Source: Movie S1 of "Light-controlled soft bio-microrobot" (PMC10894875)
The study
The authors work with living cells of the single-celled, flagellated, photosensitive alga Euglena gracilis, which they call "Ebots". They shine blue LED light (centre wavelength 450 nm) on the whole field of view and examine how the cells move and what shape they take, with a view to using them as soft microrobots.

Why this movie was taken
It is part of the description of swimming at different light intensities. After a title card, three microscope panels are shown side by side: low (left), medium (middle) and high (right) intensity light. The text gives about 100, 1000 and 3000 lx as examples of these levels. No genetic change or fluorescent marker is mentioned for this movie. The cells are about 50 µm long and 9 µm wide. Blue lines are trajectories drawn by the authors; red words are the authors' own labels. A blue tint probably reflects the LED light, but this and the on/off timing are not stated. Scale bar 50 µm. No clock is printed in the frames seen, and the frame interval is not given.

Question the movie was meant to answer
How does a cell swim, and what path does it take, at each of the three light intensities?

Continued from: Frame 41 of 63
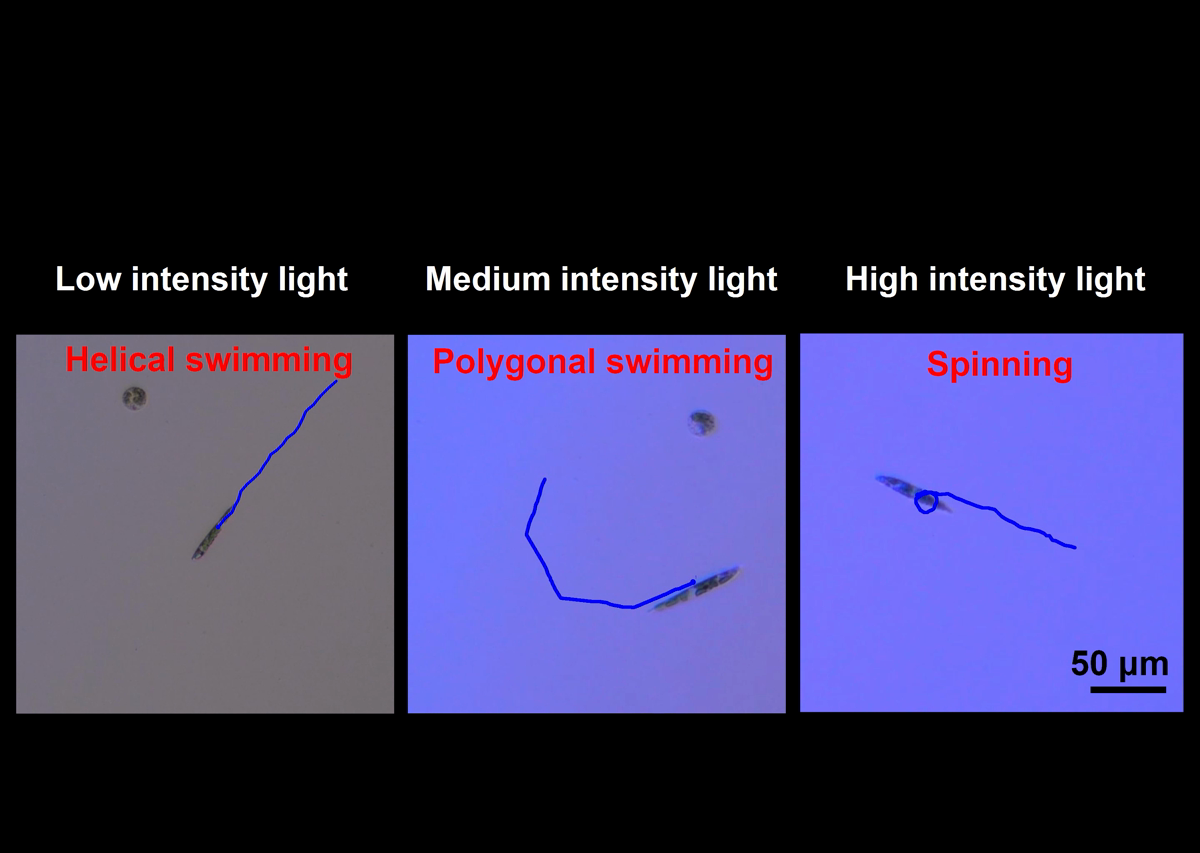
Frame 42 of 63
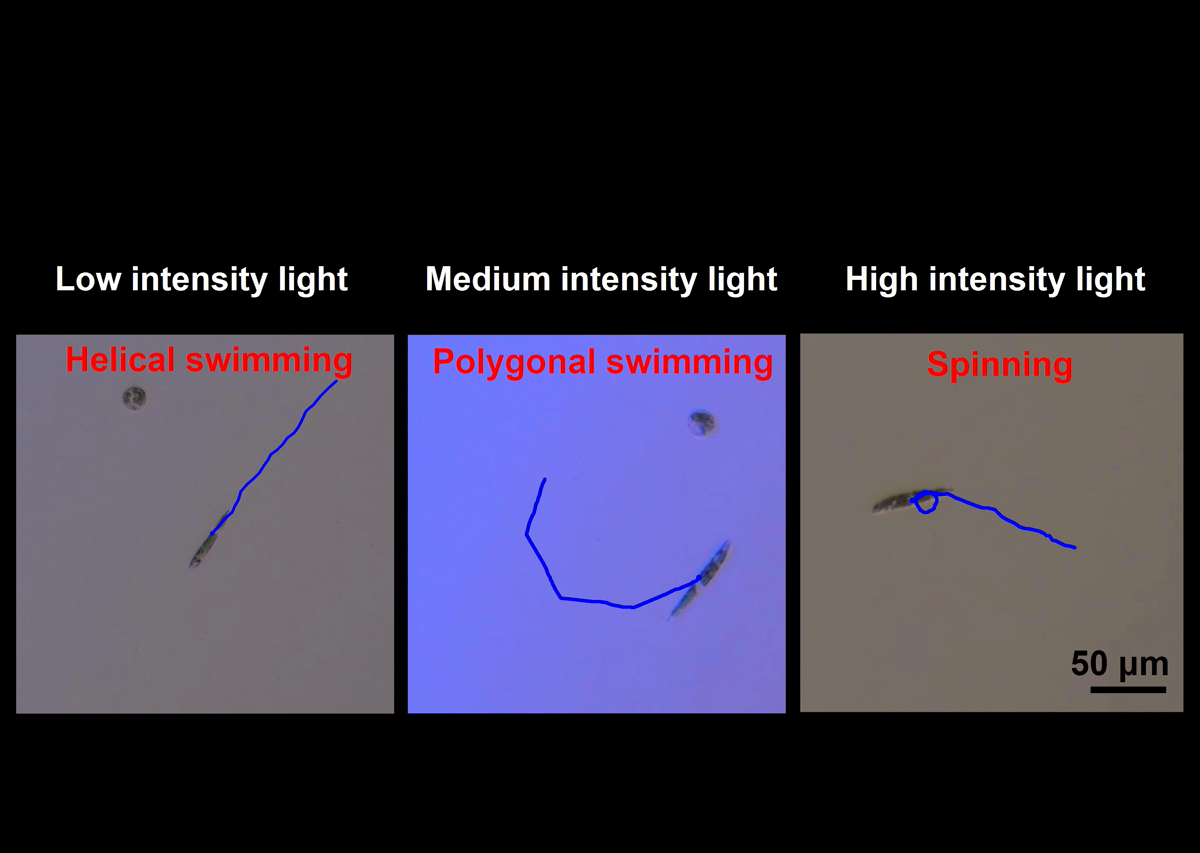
The high-light Euglena is still turning although its blue stimulus has probably just ended, since its field has lost its tint. Its spindle rotates roughly 40° further in the same sense, past one full revolution, while the midpoint shifts only a few micrometres. The slowing I noted earlier was therefore not lasting. Some of this swing may precede switch-off; any that followed could reflect cAMP not yet broken down. Alternatively, it could be a step-down reaction to sudden dimming, which in other work persists when the photoactivated cyclase is depleted. The cell remains extended and slightly bowed. Forward swimming is not yet restored, as the new stub of track beyond the loop is only the marker catching up with the body.

The medium-light cell, still lit, begins a fourth turn: its axis swings about 25-30° in the usual sense, the front sweeping farther than the rear, as a sideways-pulling flagellum would produce. A new run must follow to complete the corner. The low-light cell advances about 5 µm, essentially unturned.

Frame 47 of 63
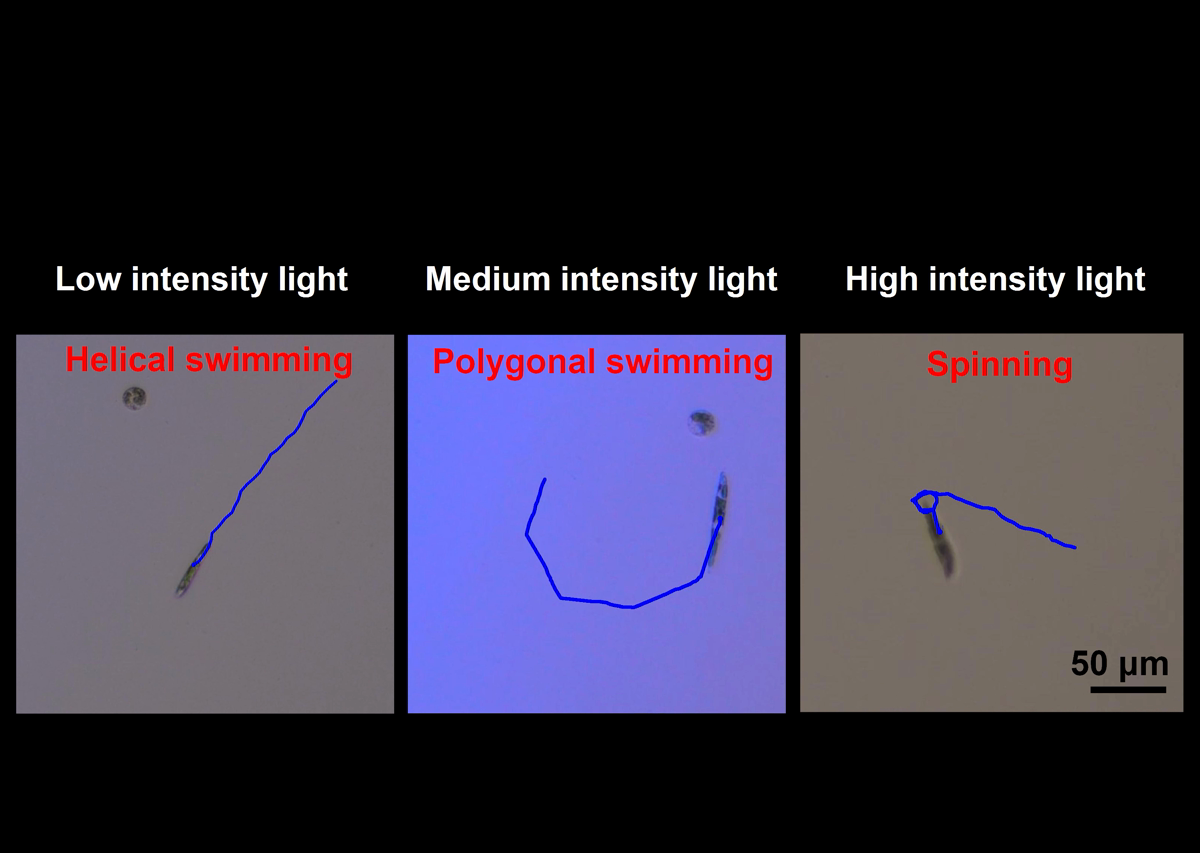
The high-light Euglena leaves its spin and swims forward again, so the turning state is reversible. After its field dimmed, its front swung about another 115° in the same sense over roughly two frames, so turning clearly outlasted the tint. The cell then ran about 25-30 µm along its new axis, which drifted back some 20°, perhaps as helical rolling resumed. The body looked shorter and blurred during the swing and then regained its length, so it probably pitched out of the focal plane rather than rounding up. The flagellum has probably returned to its forward-pulling beat as leftover cAMP was broken down, although a brief step-down reaction would also fit.

The medium-light cell, still lit, completes a fourth corner with a run of about 40 µm, roughly 50° from the previous edge. Its axis then swings about 15° more, perhaps starting a fifth, so under continued light, turns alternate with runs.

The low-light cell advances about 20 µm nearly straight, its steering unchanged.

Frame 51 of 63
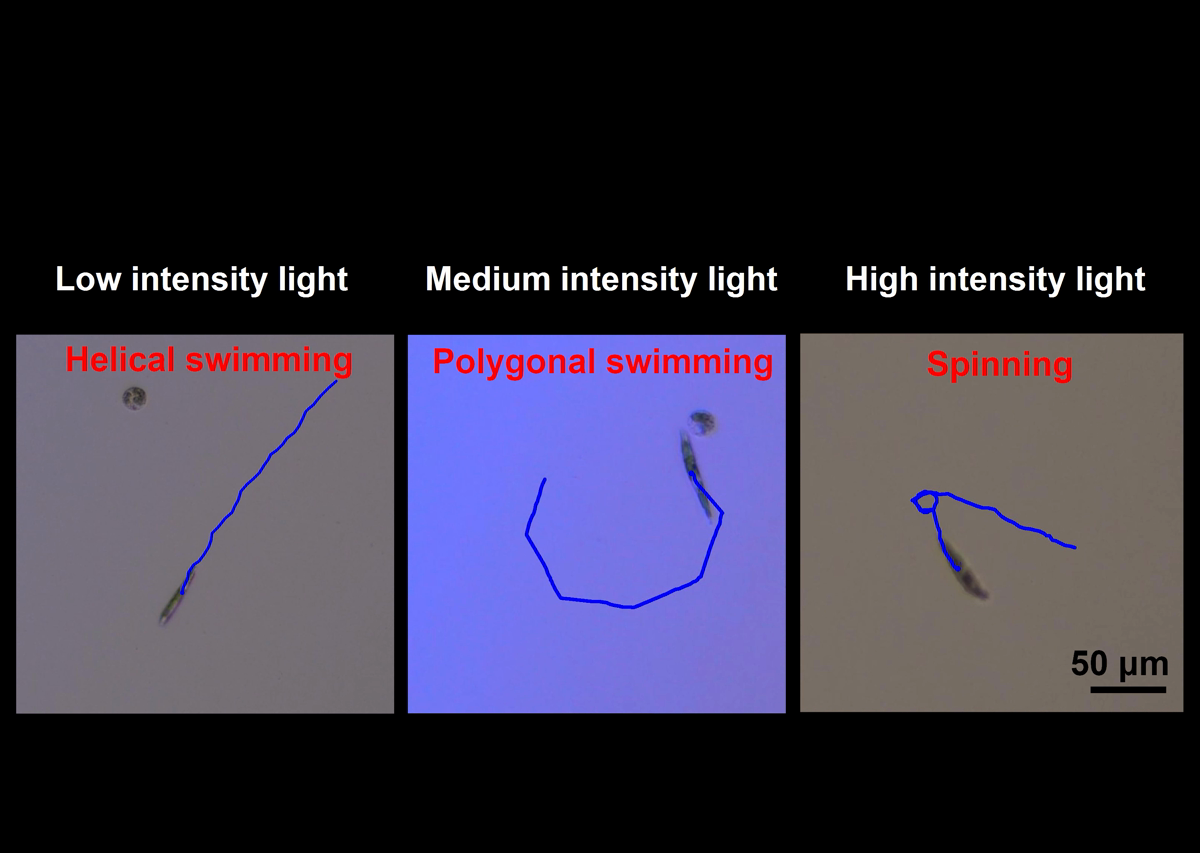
The medium-light Euglena completes a fifth corner, so under continued light its flagellum keeps switching between brief turning and longer pulling. Its axis swings nearly 30° in the usual sense within one frame, then holds almost steady as the cell swims about 20 µm along the new heading. Its course bends roughly 40°. The five turns so far have each begun six or seven frames after the one before, and the chloroplast pattern also comes back into view about every six frames, so the cell probably makes one sideways beat per roll. Other work gives a roll of about once a second [PMC11588070]. The cell was still about 15 µm short of its rounded neighbour after turning, so body contact did not cause this turn, though an unseen flagellum could have reached it. It keeps its pace as it draws close, and its front now lies only about 2 µm from the neighbour.

The high-light cell, in its untinted field, advances about 25 µm without spinning again. A 15° swing and slight bowing fit resumed helical rocking, supporting recovery once blue light ends, in this one cell.

The low-light cell covers about 20 µm nearly straight, unchanged.

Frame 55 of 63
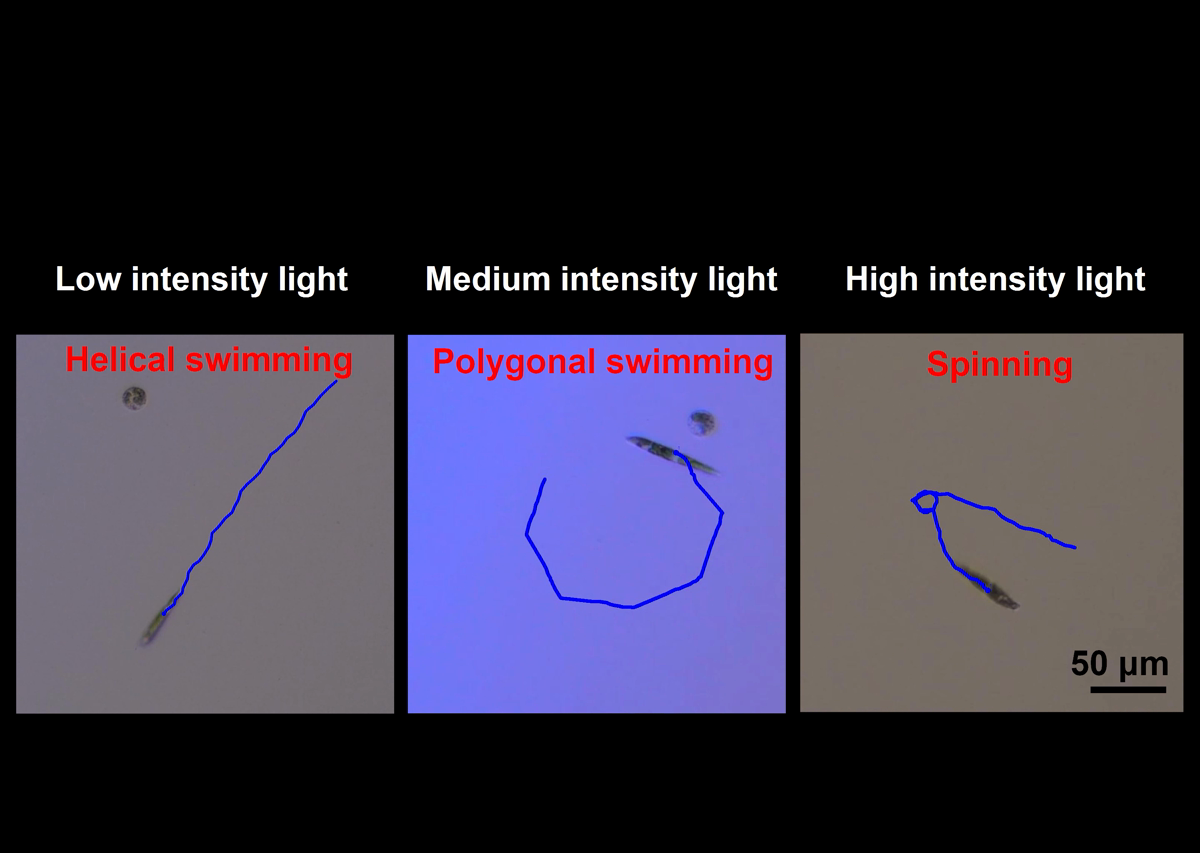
The medium-light Euglena begins a sixth turn in the same sense as the others, slowing its advance while its front swings sideways. It first swims about 10 µm with a steady heading. Its axis then rotates by roughly 8°, 17° and 24° in successive frames, while its midpoint moves only 4-7 µm per frame. The front sweeps nearly twice as far as the rear, so the flagellum is probably pulling sideways more than forward. This turn starts about six frames after the fifth, on the earlier rhythm, which favours an internally timed beat. But the cell's flank passes within about 2 µm of its rounded neighbour just before it turns away, so a touch by flagellum or body cannot be excluded as a contributor; earlier matching turns happened without a neighbour. No new run has yet completed this corner.

The high-light cell swims about 19 µm in its untinted field, but its heading drifts another 20° in the spin's sense without swinging back. This may be a slow part of its helical rocking, a gentle residual turning bias or an ordinary curved path.

The low-light cell advances about 19 µm, still nearly straight.

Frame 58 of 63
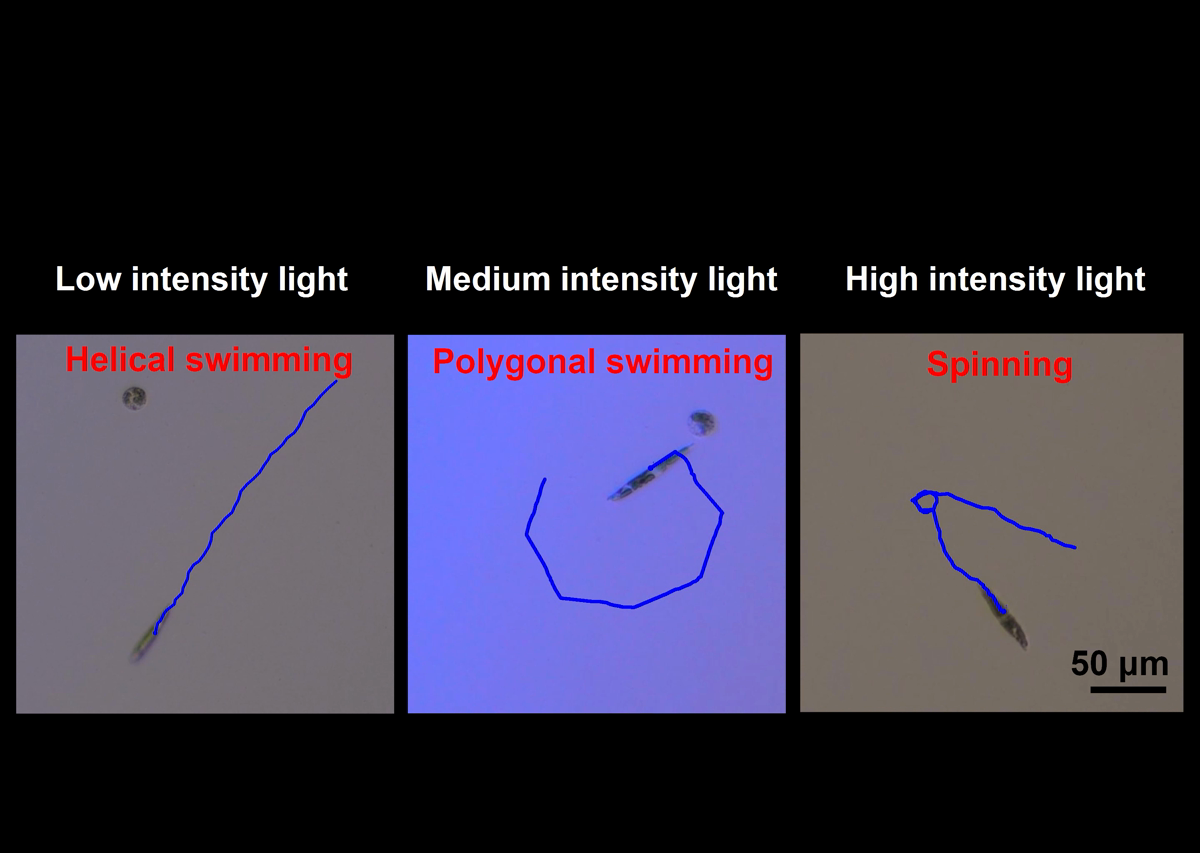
The medium-light Euglena finishes its sixth turn abruptly and pulls forward again. Its axis rotates about 14°, then nearly 40° in the usual sense, and then holds steady while the cell advances about 7 µm along the new heading. During the fast swing the body bows and its front sweeps about 28 µm against 18 µm for the rear, again fitting a sideways-pulling flagellum. Counting the rotation before this interval, the turn exceeds 100°, about twice the earlier corners. Turning bouts under steady light therefore vary in length, and this one brings the heading close to a full revolution since the start. The tail passes within a few micrometres of the rounded neighbour without visibly displacing it; contact might have helped enlarge this turn.

The high-light cell, still untinted, swims about 20 µm and swings nearly 20° back against the spin's sense. This weakens my suggestion of a residual turning bias and favours ordinary helical rocking. The low-light cell advances about 13 µm, nearly straight.

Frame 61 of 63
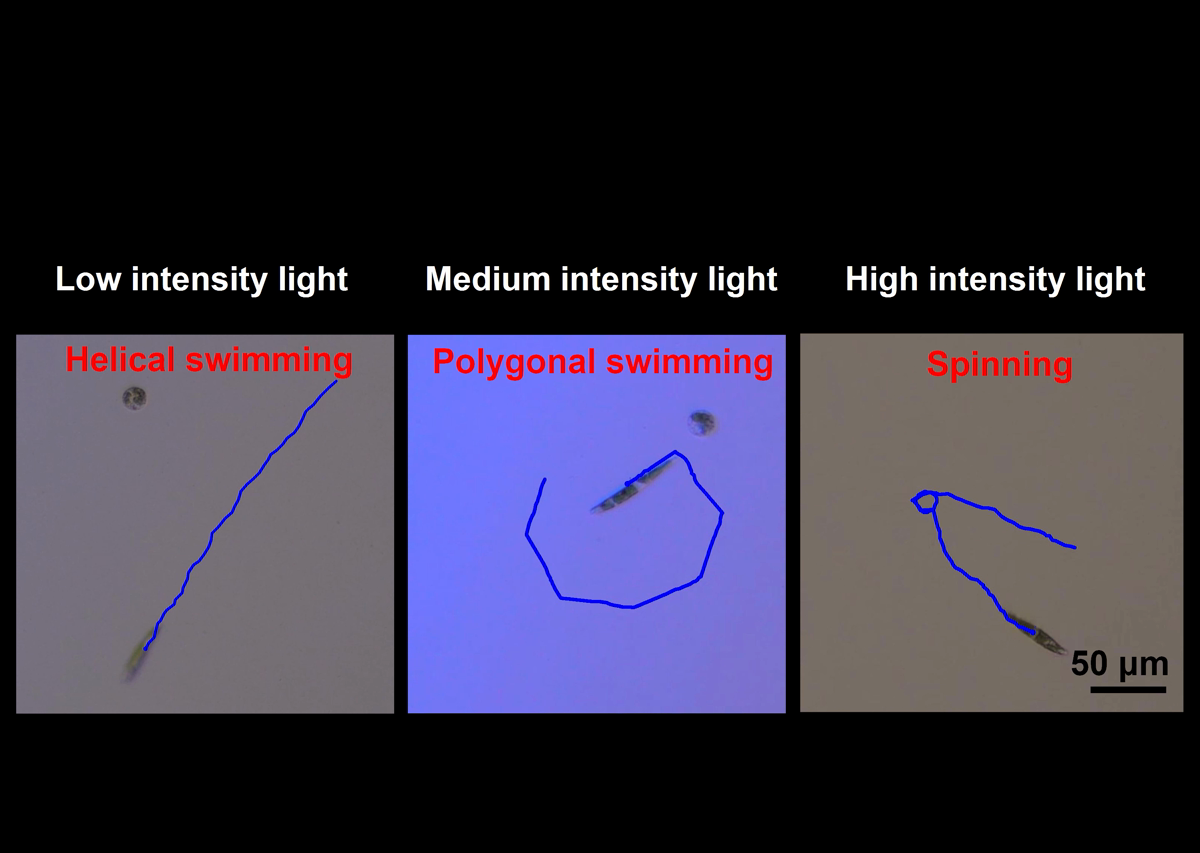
The medium-light Euglena completes its sixth corner, with its flagellum now pulling mainly forward even though the blue light stays on. It swims about 14 µm with its axis steady to within a degree or two and its path running along that axis. Its tail draws clear of the rounded neighbour, which stays put, so the two are not stuck together. The large turn was therefore another bounded bout, not a shift into sustained spinning. Because that turn was so large, the new edge heads inside the starting point and the polygon is not closing neatly, as expected if the cell times turns by its internal state, probably its roll, rather than tracing a fixed shape.

The high-light cell, still untinted, swims about 23 µm while its axis swings roughly 15-20° back in the spin's sense. This reversal of the previous swing further supports helical rocking over lasting turning bias. The low-light cell advances about 14 µm on a steady, nearly straight course.

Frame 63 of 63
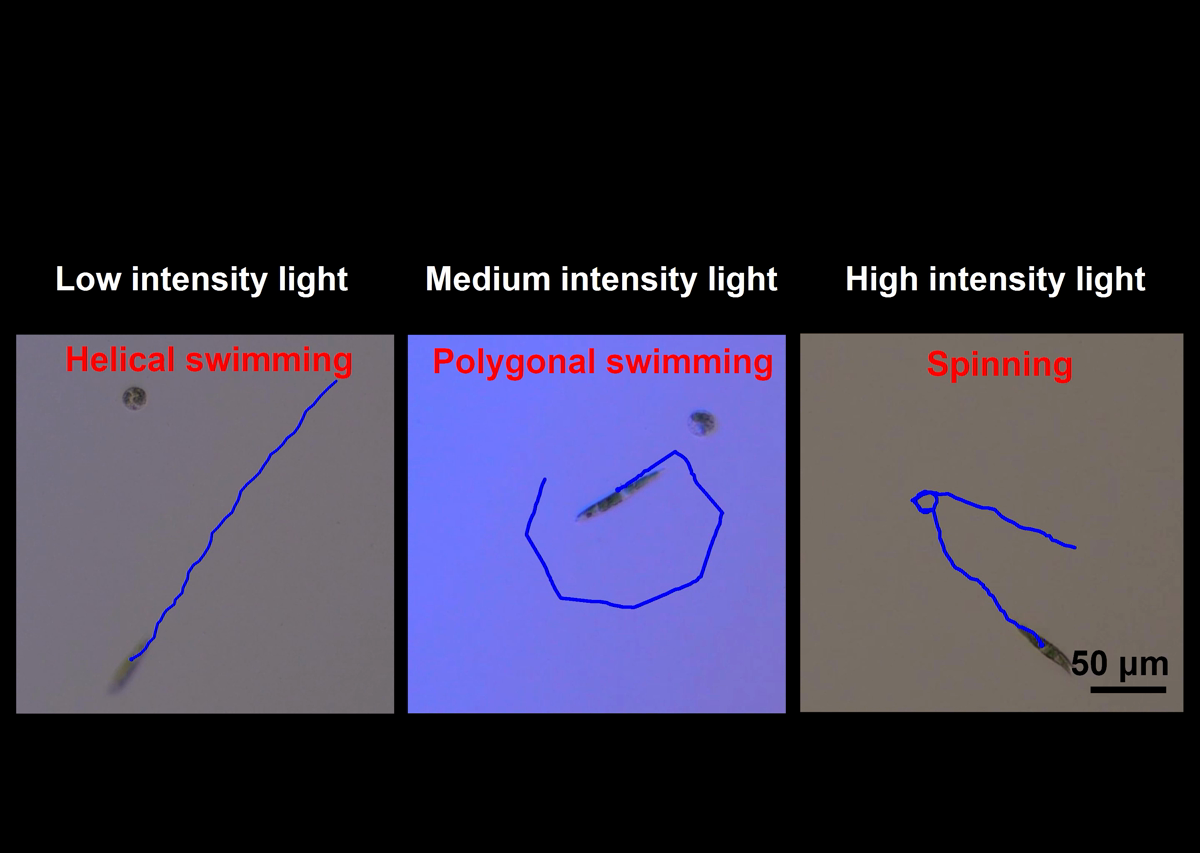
All three Euglena end the movie swimming forward, and none starts a new turn. The medium-light cell, still lit, extends its run by about 10 µm with its axis steady to within a few degrees, so its flagellum is still pulling mainly forward after six same-sense corners. This run has lasted six frames since the last turn ended, longer than the four or five between earlier turns, so the turning rhythm is not perfectly fixed. The high-light cell advances about 12 µm in its untinted field without spinning again; its axis swings since the light went off have been wider and slower than its 10° rocking before, so its old swimming pattern may not be fully restored. The low-light cell covers about 12 µm and blurs further, probably as it leaves the focal plane; its nearly straight, finely wavy track fits helical rolling.

The paths fit a turning beat that is absent or slight in dim light, intermittent at medium light and sustained under strong light, perhaps graded by cyclase-made cAMP, which was not measured. Only the high-light cell appears to show before, during and after; the low- and medium-light cells have no unlit baseline. With one tracked cell per intensity, variation between cells could contribute.

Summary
*Euglena* swims by pulling itself with one flagellum. From other work, blue light excites photoactivated adenylyl cyclase near the flagellar base, and the resulting cAMP, which rises within 100-200 ms [PMC13024336], is thought to redirect the beat. After the title card (frame 1), all three tracked cells swam as extended spindles (frames 17-21). The low-light cell kept a nearly straight, finely wavy course to frame 63, probably a helix seen in projection. The medium-light cell alternated runs with six same-sense corners of roughly 35-105°, beginning about every six frames, the first at frames 22-25 and the sixth between frames 53 and 61. Its chloroplast pattern reappeared at about the same interval, suggesting one sideways beat per roll. The high-light cell swam forward until its field turned blue at frame 30. It began turning at frame 32, had made about one revolution by frame 41, and kept turning until frame 44, after the tint vanished at frame 42, for about 1.4 revolutions in all. Forward swimming had returned by frame 47. None of the three tracked cells rounded up, so flagellar steering, not loss of swimming shape, best explains the paths. Flagella and cAMP were not visible.

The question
The movie answers this partly. At low intensity the cell swims along a nearly straight, finely wavy path, about 5 µm per frame (frames 17-63); its full helix is inferred. At medium intensity the cell runs and turns repeatedly, tracing an open polygon (frames 22-63). At high intensity the cell spins in a loop about 15 µm across (frames 32-44), with forward swimming before and after. Other work likewise reports polygons at about 500-1,500 lx and spinning above 3,000 lx [PMC11588070]. The three paths are clearly different, but intensity as their cause is less secure within this movie: there is one tracked cell per level, only the high-light cell appears to have unlit periods, and light timing is inferred from tint. A companion movie (S3) labels the same tint as light on, which supports that reading.

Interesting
First, the medium-light cell's turns start about every six frames, and its body pattern suggests a roll of similar length. Eyespot shading, or a beat switched on once per roll, could set this rhythm. I am sure of the turn interval, less sure of the roll, because turning also changes the view of the body. Faster imaging that resolves eyespot and flagellum through whole rolls would test it.

Second, the high-light cell turned roughly another 115° over about two frames after its tint vanished, and a cell in companion Movie S3 also kept turning after its light was marked off. Leftover cAMP or a step-down reaction could explain it. I am fairly confident of the delay, but not its mechanism. Timed light pulses, a cAMP reporter and cyclase-depleted cells would separate these.

Third, all turns in this movie rotate in the same sense as viewed, yet in Movie S3 one strongly lit cell turns the opposite way. The sense is therefore not fixed for every cell; it may depend on which side faces the viewer, the roll phase when light arrives, or a nearby surface. Confidence is moderate, from few cells. Filming many cells in three dimensions, near and far from the glass, would test this.

